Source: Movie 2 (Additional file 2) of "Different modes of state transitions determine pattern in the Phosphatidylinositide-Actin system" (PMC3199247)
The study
The authors depolymerise actin in Dictyostelium cells with latrunculin A, rinse the drug away, and film the substrate-attached cell surface by TIRF microscopy while actin reorganises. In this stage circular actin waves form, separating an enclosed inner territory from an external area. The study relates actin patterns to membrane phosphoinositides and the phosphatase PTEN.

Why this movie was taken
To follow the lipid PI(4,5)P2 (PIP2) together with an actin wave. The cell (AX2-214 parent strain) expresses mRFP-LimEΔ, which labels filamentous actin, and PH-PLCδ1-GFP, which labels PIP2. Left panel: mRFP channel in grey. Middle panel: GFP channel of the same cell in grey, recorded simultaneously. Right panel: fluorescence intensity along a line scan (green, PIP2 label; red, actin label); horizontal axis 0 to 17 µm. The scan position is drawn as a narrow box on the images in the first frame. Frames are 1 s apart; no clock is printed and the images carry no scale bar.

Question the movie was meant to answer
How, if at all, does the PIP2 label change in space and time in relation to the actin wave?

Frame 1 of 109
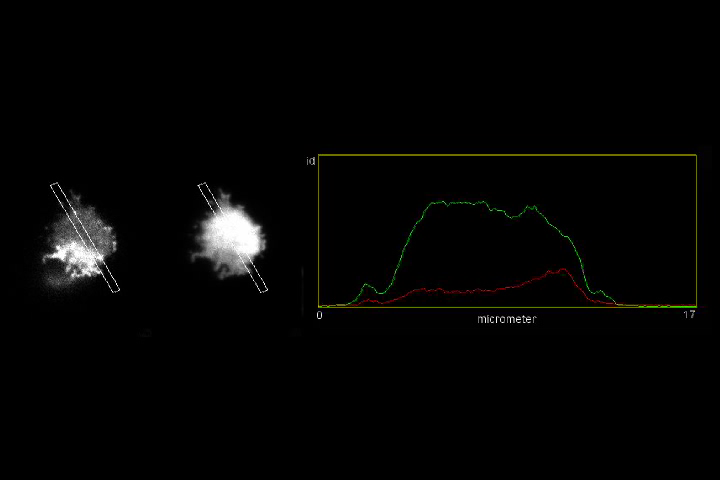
This Dictyostelium cell is rebuilding its cortex after latrunculin A washout, and TIRF shows only the thin layer where its membrane faces the substrate. LimEΔ binds filamentous actin there, while the PLCδ1 PH domain binds PIP2 in the inner leaflet. From other work, PI3-kinase converts PIP2 to PIP3, PTEN reverses the reaction and phospholipase C cleaves PIP2. In recovering cells, Arp2/3-driven actin waves travel by assembling at the front and disassembling behind, and the territory they enclose is PIP3-rich and PTEN-poor. The movie asks whether PIP2 follows that division of the membrane.

Already the cell is polarised. Dense actin fills one side of the attached surface and runs out into ragged protrusions, while the rest carries only a sparse, even cortex. No closed ring is visible, so this is probably a wave just starting or one seen near the cell border. PIP2 is abundant over the actin-poor membrane and weaker over the actin-rich side. Along the scan, PIP2 declines from its plateau as actin climbs to its peak near 11 µm. That peak lies close to the cell edge, where membrane contact also thins out, so one frame cannot establish local PIP2 depletion; a PIP2 change that travels with the actin would be stronger evidence.

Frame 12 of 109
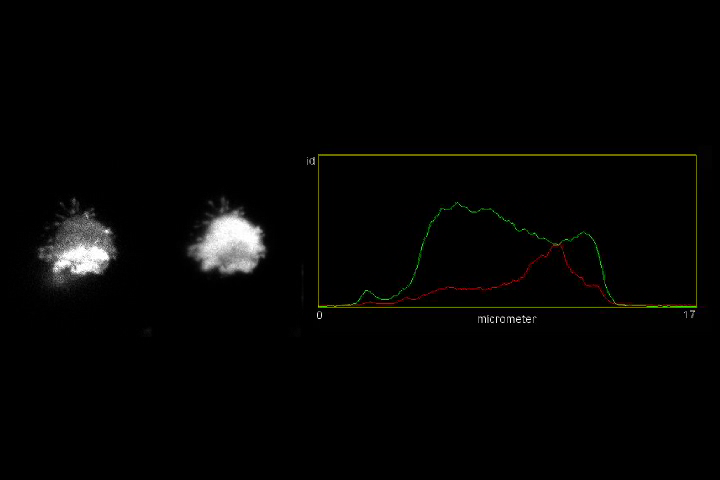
The actin is consolidating into a compact band, and PIP2 now dips locally beneath it. In 11 s the actin peak grows by more than half but stays near 11 µm, while the ragged protrusions beyond it spread and merge into a continuous border. One protrusion curls into an actin-lined loop that loses most of its actin by frame 12. PIP2 falls by up to a quarter at 9–10 µm, on the inner flank of the band, yet roughly triples near 12 µm in the newly attached rim. It therefore has a trough near the actin peak and rises slightly before the edge.

This weakens my earlier concern that thin edge contact explains the loss. The unchanged PIP2 maximum elsewhere argues against bleaching. PI3-kinase is probably converting PIP2 where actin assembles, though phospholipase C could contribute; this probe cannot separate them.

At the opposite end the cell withdraws by nearly 1 µm, leaving PIP2-bearing retraction fibres, so its attached surface shifts toward the actin-rich side. The band itself has not yet clearly travelled.

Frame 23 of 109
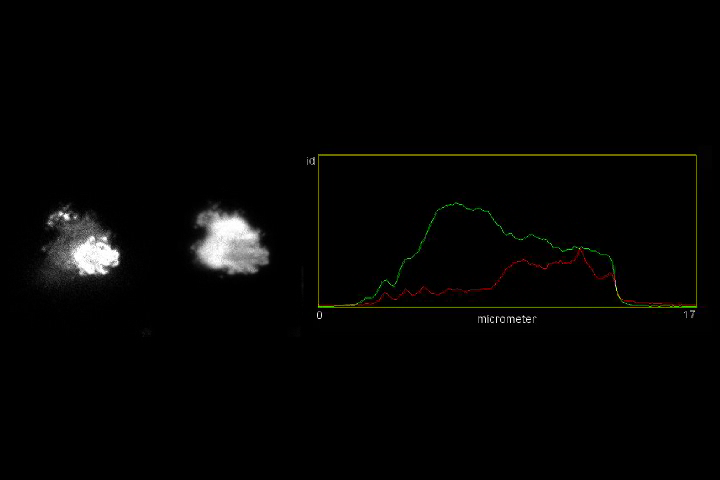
The actin wave now travels, and the reduced-PIP2 zone moves with it. The band loses its far limb within about 5 s as filaments disassemble or leave the substrate there, while the rest condenses into a rounded patch. Along the scan, the patch's inner border advances by about 1 µm, to near 8.2 µm, over the first 8 s and then stops. That is close to the 0.1 µm/s reported for these waves (PMC2851664). The sharpest PIP2 fall shifts inward with it.

The patch now extends to about 13 µm with roughly even actin and no hollow centre, so it is not yet a ring. PIP2 across it is about 55–65% of its maximum, and the low-PIP2 area in the cell image matches the patch. This strengthens the case for local depletion over poor edge contact. Where the actin limb vanished, PIP2 dips slightly and returns to its earlier intermediate level, so that thin margin does not show whether depletion needs an active wave above it.

Small actin foci appear in the PIP2-rich membrane and cluster at the opposite end; they may be endocytic or adhesion sites.

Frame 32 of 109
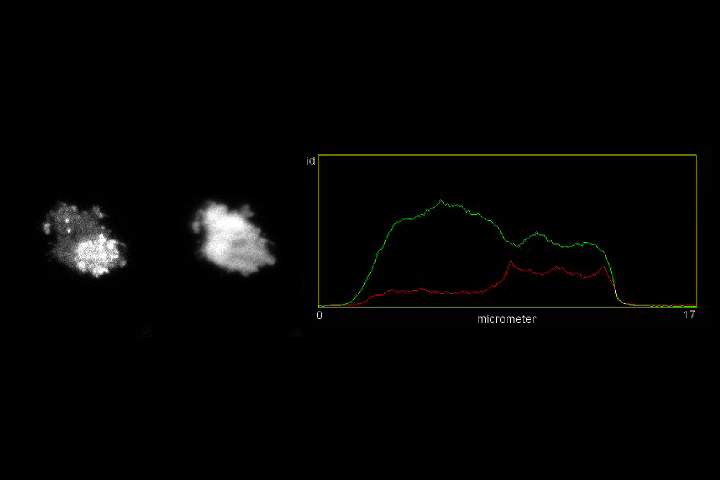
The wave falters instead of advancing. Its inner border slips back by about 0.4 µm until frames 28–29 and regains most of this by frame 32, ending near 8.2 µm, while actin inside the patch falls by roughly a fifth. Disassembly probably outpaces assembly for a few seconds; the brief blur around frame 31 comes too late to explain the retreat. The patch still reaches about 13 µm, with a modest actin peak at the border but no convincing hollow.

PIP2 stays reduced across the patch, at roughly 60–65% of its maximum, so the territory keeps its lipid state while its actin weakens. A shallow dip near 9 µm and a bump beside it were already present at frame 1, before the wave arrived, so they probably reflect uneven excitation rather than sites of removal and replenishment.

The opposite end spreads by about 1.5 µm along the scan, mostly by frame 28, and fills the earlier indentation, as the actin foci there disperse. PIP2 rises in this strip probably because membrane re-enters the TIRF layer, rather than through new synthesis. The foci's loss during re-spreading fits transient adhesion or retraction structures, without excluding endocytosis.

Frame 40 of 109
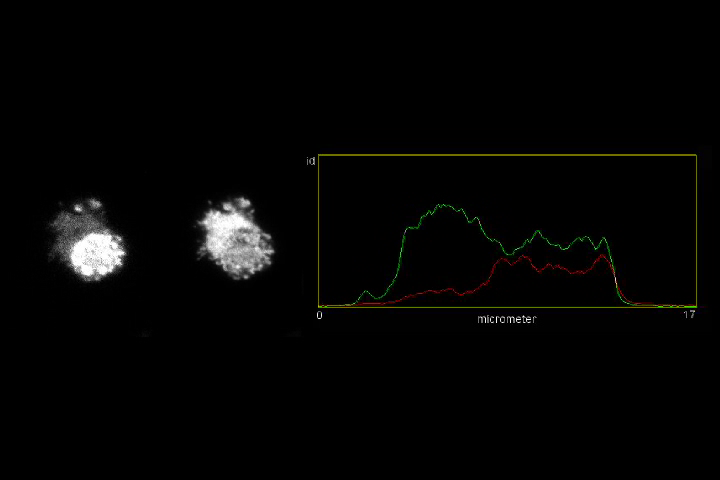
The wave has resumed its advance into the PIP2-rich membrane. Actin first builds at the inner border, peaking around frames 35–36 at well above its level farther inside the patch. The border then broadens as its leading flank moves about 0.6 µm, from roughly 8.1 to 7.5 µm, while the cell edge stays near 13 µm. Net assembly ahead of the band probably drives this growth. The ragged patch fuses into a rounded disc with actin maxima at both borders and a shallow interior dip, an early hint of a ring that is still far from hollow.

A PIP2 trough now emerges within the advancing actin border, near 8.4 µm, at about half the maximum; farther inside, PIP2 holds near two-thirds. Focus sharpens between frames 31 and 36, which would exaggerate a narrow trough, but it deepens further afterwards. This supports strongest loss at the front. The interior bumps keep fixed positions, so they are not evidence of recovery behind it.

The opposite end withdraws again by about 1 µm, reversing its re-spreading. Internal actin foci fade, while two actin- and PIP2-bearing contacts become separated from the main attached surface, probably small protrusions or retraction remnants.

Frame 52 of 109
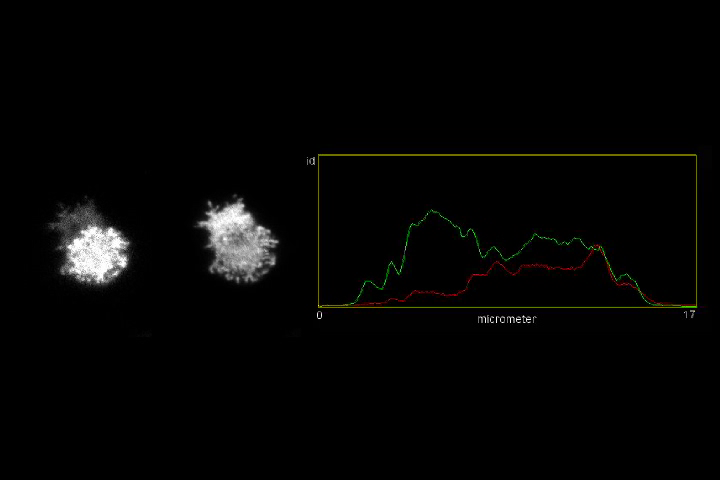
The wave keeps advancing into the PIP2-rich membrane, after a pause. Its leading actin rise holds near 7.6 µm until about frame 44, then moves to 6.8 µm at roughly 0.1 µm/s, and PIP2 drops where actin steps up. The deepest PIP2 trough, just under 50% of maximum, lies near 8.4 µm, well behind that step. Farther inside, PIP2 stays near two-thirds of maximum, as it has since the patch formed, so the trough is an extra loss added to a steady reduced level. At 9 µm, PIP2 climbs from about half the maximum toward this level as the front moves on, so partial recovery behind the front is likely, perhaps by resynthesis or lateral supply.

Around frames 42–44 a sharp actin spike near 8.6 µm coincides with a local PIP2 bump, and a narrow PIP2 notch opens at the foot of the front near 7.5 µm; both features then fade. A passing membrane fold could raise both labels and lift the membrane beside it, so PIP2 need not mirror actin point by point.

The interior actin dip has flattened, weakening my hint of a ring. The wave-side margin spreads by nearly 1 µm as actin- and PIP2-bearing fingers, while the isolated contacts opposite become thin processes, several of which persist.

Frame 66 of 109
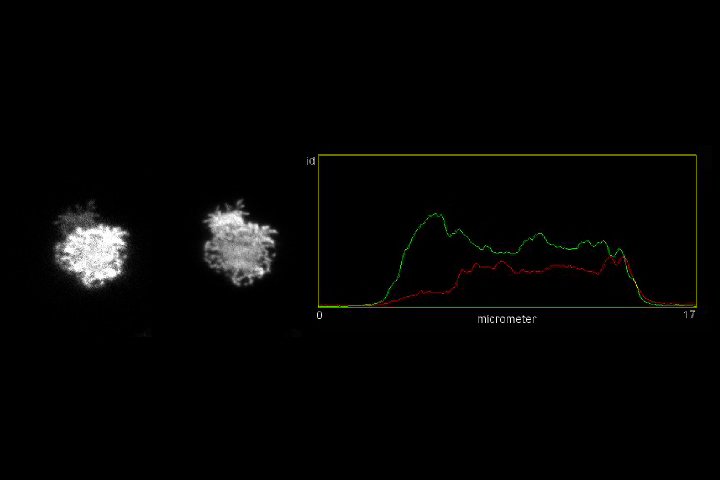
The wave is taking over more of the attached membrane, and the PIP2-rich state shrinks to a cap at the opposite end. The actin disc spreads sideways as well as forward, and high PIP2 disappears from the flank it enters, so the loss now appears off the scan line too. Along the scan, the leading actin rise moves unevenly from about 6.8 to 6.2 µm, while PIP2 ahead of it stays near its earlier maximum.

The PIP2 trough stays behind the rise but shifts between roughly 6.7 and 8.6 µm, ending broad and shallower at about 57% of maximum. Deepest loss near the front is therefore a tendency, with removal and replenishment probably fluctuating locally. The interior remains actin-filled, not ring-like.

Beyond the wave, the thin processes withdraw, and one actin focus brightens and fades within several seconds, possibly an endocytic event. At the wave-side margin, fingers fill in and the actin peak shifts outward to nearly 14 µm, so actin also pushes the rim.

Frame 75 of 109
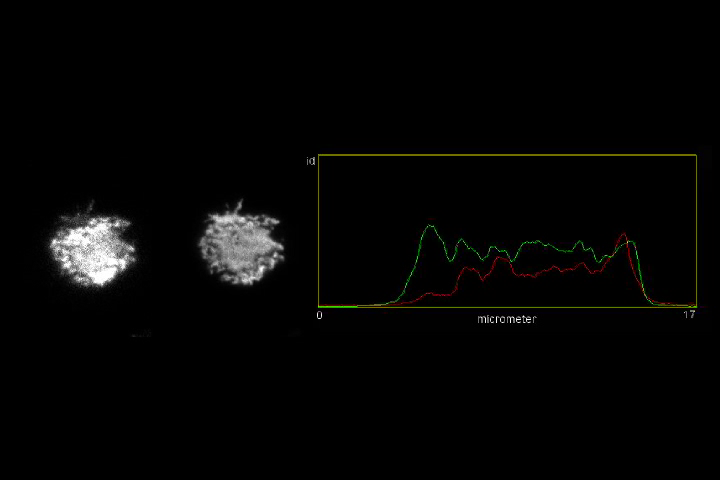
The wave now closes on the last PIP2-rich membrane, but in surges rather than steadily. Its front first loses its step: by frames 69–73 actin slopes gradually up to a peak near 8 µm, with the PIP2 drop around or just behind it. By frame 75 a new actin step appears at 6.2–6.5 µm, beside a fresh PIP2 dip near 5.9 µm. Local disassembly and reassembly probably make the front jump. That dip lies at the foot of the step, so the trough does not always trail the actin rise.

The PIP2-rich cap narrows mainly because its free edge withdraws about 0.6 µm, leaving one thin process. Its peak falls about 12%, whereas PIP2 inside the wave averages roughly the same, so their contrast shrinks through loss from the cap rather than clear interior recovery.

The opposite rim spreads about 0.4 µm and its actin peak grows by nearly half. PIP2 stays substantial there, dipping only farther inside, so actin density alone does not set PIP2 level. Interior actin is lower than both borders, but not hollow.

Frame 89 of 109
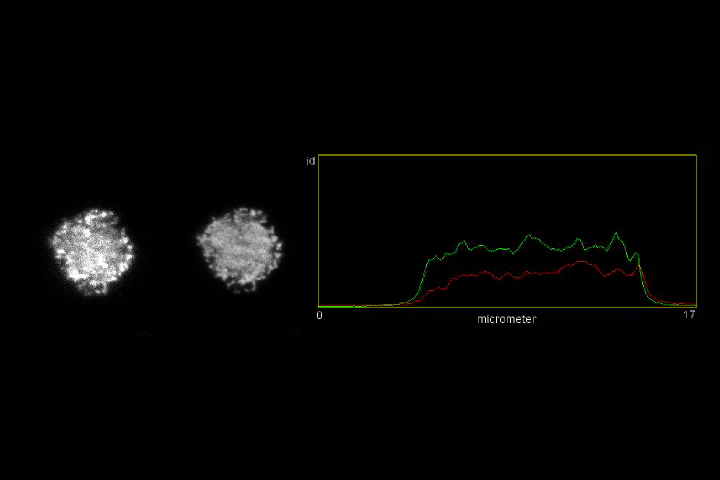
The last PIP2-rich cap disappears, and the wave's sharp borders then dissolve, leaving one nearly uniform attached membrane. Between frames 76 and 80 PIP2 in the cap falls by about a fifth, to roughly the level inside the wave, while the cap's edge withdraws about 0.3 µm and the last thin process vanishes. Along the scan the leading actin rise moves only about 0.3 µm, and the outermost micrometre stays actin-poor until frames 88–89. PIP2 loss therefore precedes dense actin in this last strip, although fading contact at its edge probably contributes. A narrow PIP2 trough near 7.5 µm lies between two actin peaks where actin is low too; both labels rise there around frames 80–82, so the membrane may have been slightly lifted.

The dense rim opposite also breaks up: local actin patches rise inside the cell around frames 82–87 and fade, and the profile's highest actin peak ends about a third lower. Discrete actin foci now line a rounder margin. The front probably loses its drive once no external membrane lies ahead, with disassembly outpacing assembly.

PIP2 has not rebounded: it stays near its former within-wave level. Actin also remains above the sparse cortex of the former cap, so the membrane probably retains inner-territory character. The within-wave PIP2 level has fallen by less than a tenth since frame 12, so bleaching can explain little.

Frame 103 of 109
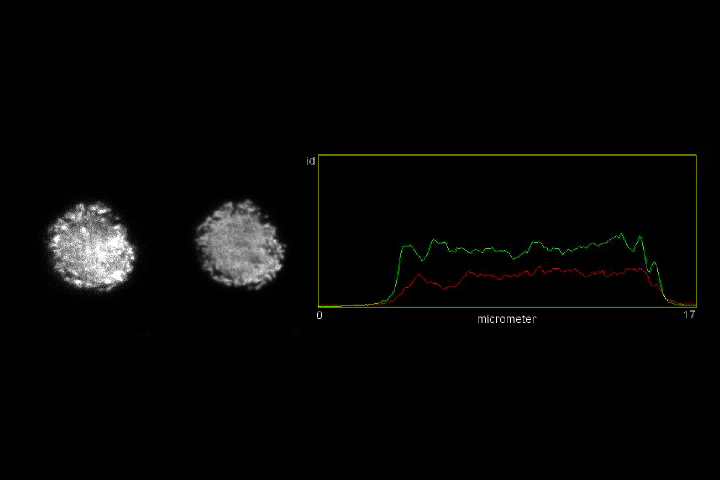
The attached membrane stays in a single, low-contrast state while the cell spreads: no travelling front or new PIP2-rich territory forms in these 14 s. Both plateaus remain near their frame 89 levels, so actin loss from the breakup has levelled off rather than continuing toward the sparse cortex of the former cap. PIP2 still shows no rebound, and its steadiness argues against strong bleaching now.

The former wave-side margin extends by about 0.7 µm, mostly within the first 5 s, and the former cap side creeps out by about 1 µm. Short actin- and PIP2-bearing ridges line the border, probably small ruffles or folds that raise both labels.

Actin also gathers along one stretch of margin around frames 94–98, then by frame 103 becomes a broader, patchy enrichment reaching inward, while membrane near an adjacent border stays actin-poorer. PIP2 shows no clear matching decrease or increase, so actin density alone does not dictate PIP2. Whether this asymmetry precedes another wave cannot yet be told.

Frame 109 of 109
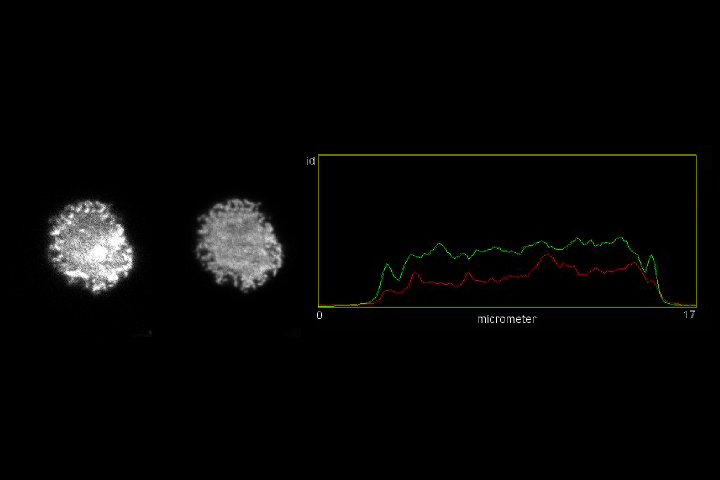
The cell gathers actin into a compact interior focus without founding a new PIP2 territory. Actin near 10.3 µm rises by roughly a third, mostly within 4 s, then holds in place instead of travelling. On the former cap side, actin falls by about a fifth, and membrane near one margin stays actin-poor. Local assembly and disassembly therefore probably diverge again, and the focus may be a new wave seed or a short-lived patch.

PIP2 shows no trough beneath the focus and no clear rise where actin thins. The membrane may already be depleted, or lipid conversion may not have started. The former cap margin creeps out about 0.4 µm as small actin- and PIP2-bearing ridges.

Over the whole movie, PIP2 is high ahead of the wave, drops at its advancing border and stays reduced, though not absent, behind it. This drop follows the front's change of membrane state rather than actin density alone. Whether PI3-kinase or phospholipase C causes it remains untested here.

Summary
After latrunculin washout, this cell's substrate-facing membrane splits into two states: a PIP2-rich external area with sparse cortical actin and an actin-dense territory with less PIP2. At 0 s, actin is already concentrated on one side. By 11 s it forms a compact band with a local PIP2 dip beneath it. Both then move inward at about 0.1 µm/s until 19 s. The front slips back slightly by 28 s, then advances in surges. By 51 s, PIP2 is about half its maximum behind the leading actin rise and about two-thirds farther inside, a level that barely changes after the patch forms. The dense-actin area expands while the PIP2-rich cap shrinks. The last of the cap loses PIP2 by 79 s, before dense actin fills it. By 88 s the front has dissolved, leaving nearly uniform membrane with reduced PIP2. Until 108 s the cell spreads and gathers a new actin focus, but PIP2 does not rebound. Net assembly at the front and disassembly elsewhere probably drive these changes. The territory stays actin-filled; no hollow ring forms.

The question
PIP2 is high in the external area, falls steeply at the advancing actin border and stays reduced, though not absent, in the territory behind it. The low-PIP2 zone moves with the wave (frames 12–66), clearest in frames 40–56, and the last PIP2-rich cap is gone by about frame 80. From about frame 38, an extra trough often lies at or just behind the actin rise, but not always: in frames 43–44 and 75 narrow dips lie at its foot. Stationary dips near 9 and 11 µm, probably from uneven excitation, make this trough and the apparent recovery look larger than they are. PIP2 does not simply mirror actin density, since the dense rim keeps substantial PIP2. The movie answers the spatial and temporal question clearly for this one cell. The authors' continuation of this recording (Movie 3) shows the reverse: as an actin front retreats, PIP2 returns to its original level in the external area it exposes. Neither movie shows the cause, because PIP3, PTEN and phospholipase C are not imaged in them. In related macropinocytic cups, PIP2 is lower inside the PIP3-rich domain and PTEN is excluded from it (PMC7616836).

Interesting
1. PIP2 dips near the front to about a quarter below the territory's steady level and partly recovers as the front moves on (frames 38–56). Removal may peak at the border, with resynthesis following. Confidence is moderate, because uneven excitation, refocusing around frames 31–36 and membrane folds all affect the signal. Averaging many fronts with a membrane-marker ratio, then inhibiting PI3-kinase or removing phospholipase C, would test this.

2. PIP2 stays low after the front dissolves (frames 89–109), so the membrane may hold an inner-territory state without a travelling border. Confidence is high for persistence over these 20 s: full PIP2 recovery in the continuation rules out bleaching as the main cause, and also shows that the state is reversible. Confidence is low for this explanation. PIP3 and PTEN reporters would test it.

3. The attached surface grows by about half as the low-PIP2 territory takes over (frames 33–109), while the PIP2-rich side re-spreads at first and then withdraws (frames 29–78). In the continuation the attached area shrinks by about a third as the PIP2-rich state returns. The territory may promote adhesion and protrusion. Confidence is high for the association in this cell but low for causation. Interference-reflection imaging across many cells, with Arp2/3 inhibited mid-wave, would test it.

